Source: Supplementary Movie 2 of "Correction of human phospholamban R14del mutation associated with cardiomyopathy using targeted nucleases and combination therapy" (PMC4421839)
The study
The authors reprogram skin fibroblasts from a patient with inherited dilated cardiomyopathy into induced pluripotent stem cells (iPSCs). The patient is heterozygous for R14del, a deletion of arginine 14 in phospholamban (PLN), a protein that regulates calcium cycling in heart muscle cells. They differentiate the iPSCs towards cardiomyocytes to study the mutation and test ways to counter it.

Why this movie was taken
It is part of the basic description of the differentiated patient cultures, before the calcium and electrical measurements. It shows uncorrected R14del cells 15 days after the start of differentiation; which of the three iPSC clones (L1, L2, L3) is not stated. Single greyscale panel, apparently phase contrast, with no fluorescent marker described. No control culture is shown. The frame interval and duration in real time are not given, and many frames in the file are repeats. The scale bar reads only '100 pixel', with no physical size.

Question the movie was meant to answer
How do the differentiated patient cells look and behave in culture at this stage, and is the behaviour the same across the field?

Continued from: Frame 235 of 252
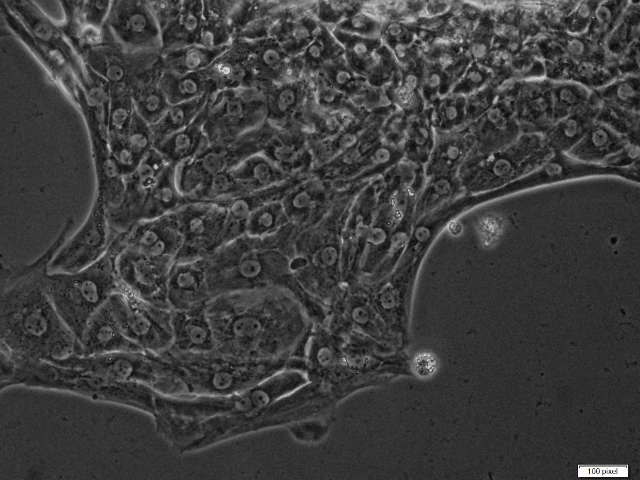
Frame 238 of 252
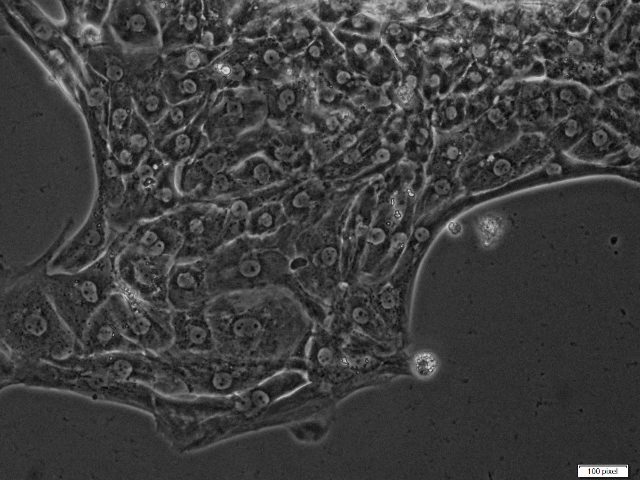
Tension continues to release across the sheet, most visibly at the bay side. The bay-edge cell, the rounded body beside it and the slender cells slip back toward the interior, losing about half of their remaining displacement, and the bay-rim strip lengthens. The patch above the slender cells loses more of its rounded outline. The granular cell was already at rest and stays there.

A return toward rest by each displaced landmark is what relaxation should produce: calcium is cleared, cross-bridges detach, and stretched junctions and adhesions draw the cells back, whether those cells are muscle or passive neighbours. The rounded body probably rides on the cell beneath it, so its movement reports the pull on that cell rather than its own activity.

The third relaxation matches the second at a similar stage, so the timing of release is as reproducible as the pull. Without real timing, this late return at the bay cannot be called slow relaxation or attributed to R14del.

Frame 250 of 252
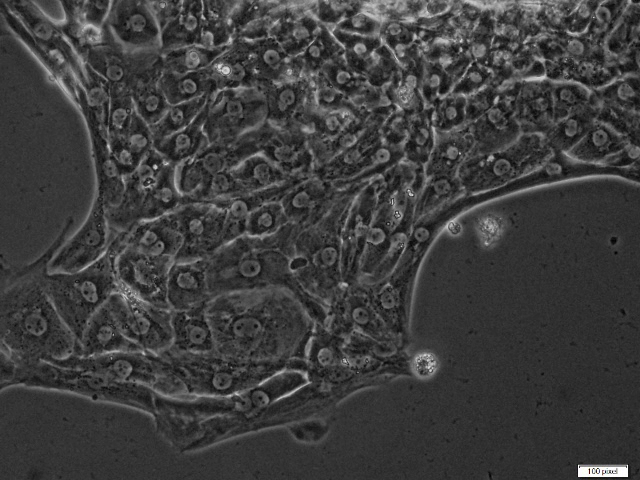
The sheet finishes its third relaxation and returns to rest. The bay-edge cell and the slender cells creep back over their last small displacement, the patch regains its resting look, and the interior nuclei and taut margins hold position. Cardiomyocytes are probably back in diastole, with cytosolic calcium low and the sarcoplasmic reticulum refilled.

The third recovery again has a quick phase and a slow tail, strongest at the bay side. Viscous creep of soft, anchored tissue explains this readily, but lingering low tension cannot be excluded.

The field has now shown three spontaneous, sheet-wide beats with the same pattern of movement, separated by complete rest. The culture is mixed in shape yet mechanically connected: regions start together, pull in different directions and release in a fixed order. At least some cells must be coupled, working cardiomyocytes. Others may be non-muscle cells carried along, so marker staining or calcium imaging would be needed to identify the muscle, and a timed control to test for any R14del effect.

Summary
In cardiomyocytes, calcium entry triggers sarcoplasmic reticulum release and sarcomere shortening; SERCA2a, restrained by phospholamban, then clears the calcium. Here the patient's cells form one mixed sheet of packed interior cells, broad spread cells and slender cells, held taut along smooth margins (frame 1). The sheet beats three times, starting after frames 34, 133 and 223, and is fully quiet between beats. Each contraction is small, typically a tenth of a nuclear diameter and up to about a fifth, but it involves most of the field. It peaks near 40, 139 and 229. Most recovery is complete by 49, 148 and 238, followed by a slow tail.

The three beats match closely in size and direction. They are not a repeated clip, because they are caught at different stages and a loosely attached corner cell creeps steadily through the movie. The intervals are about 99 and 90 frames. Most images are held for three frames, so this is about 33 and 30 distinct images. If these are evenly spaced, the rhythm is fairly regular and each beat fills about a fifth of the cycle. Real time is unknown.

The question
The movie answers this well for behaviour and poorly for identity. The culture is cohesive, mixed in shape and spontaneously beating. Activity is sheet-wide: when frame 226 catches the third contraction, regions across the field have all covered roughly half of their final movement. Behaviour is nevertheless uneven. Neighbouring regions move in different directions, the interior recoils before the bay side, and the lower margins stay almost fixed. Near-simultaneous onset implies electrically coupled cardiomyocytes, but movement cannot separate them from passive neighbours. Without a control or real timing, nothing here shows an effect of R14del.

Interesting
The bay-rim strip shortens by 2-3% in each beat, while the patch above the slender cells is lengthened by nearly 2% between the granular cell and the nucleus beyond it. The rim probably contains contracting cells and the patch is probably stretched. I am confident of the strains, less of the cell types. In other iPSC-cardiomyocyte sheets, contraction also starts at several sites and part of the sheet may be passively stretched (PMC7511828). Displacement mapping followed by troponin staining of the same field would test this.

Contraction starts together but release is staggered: at 142 the granular cell is almost home while the bay-edge cell is still fully displaced, and 46 and 235 show the same order. Regional differences in calcium decay could cause this, as could differences in load and adhesion. I am confident of the order and unsure of the cause. Calcium imaging with simultaneous motion tracking, repeated on a softer substrate, would separate them.

Recovery has a fast phase and a slow tail, clearest in the slender and bay-edge cells (49-58, 148-166). Viscoelastic creep is my preferred explanation; lingering calcium is possible, and relevant to phospholamban. Timed calcium imaging in corrected and uncorrected cells, with and without blebbistatin to remove motion, would show whether calcium has a matching tail.

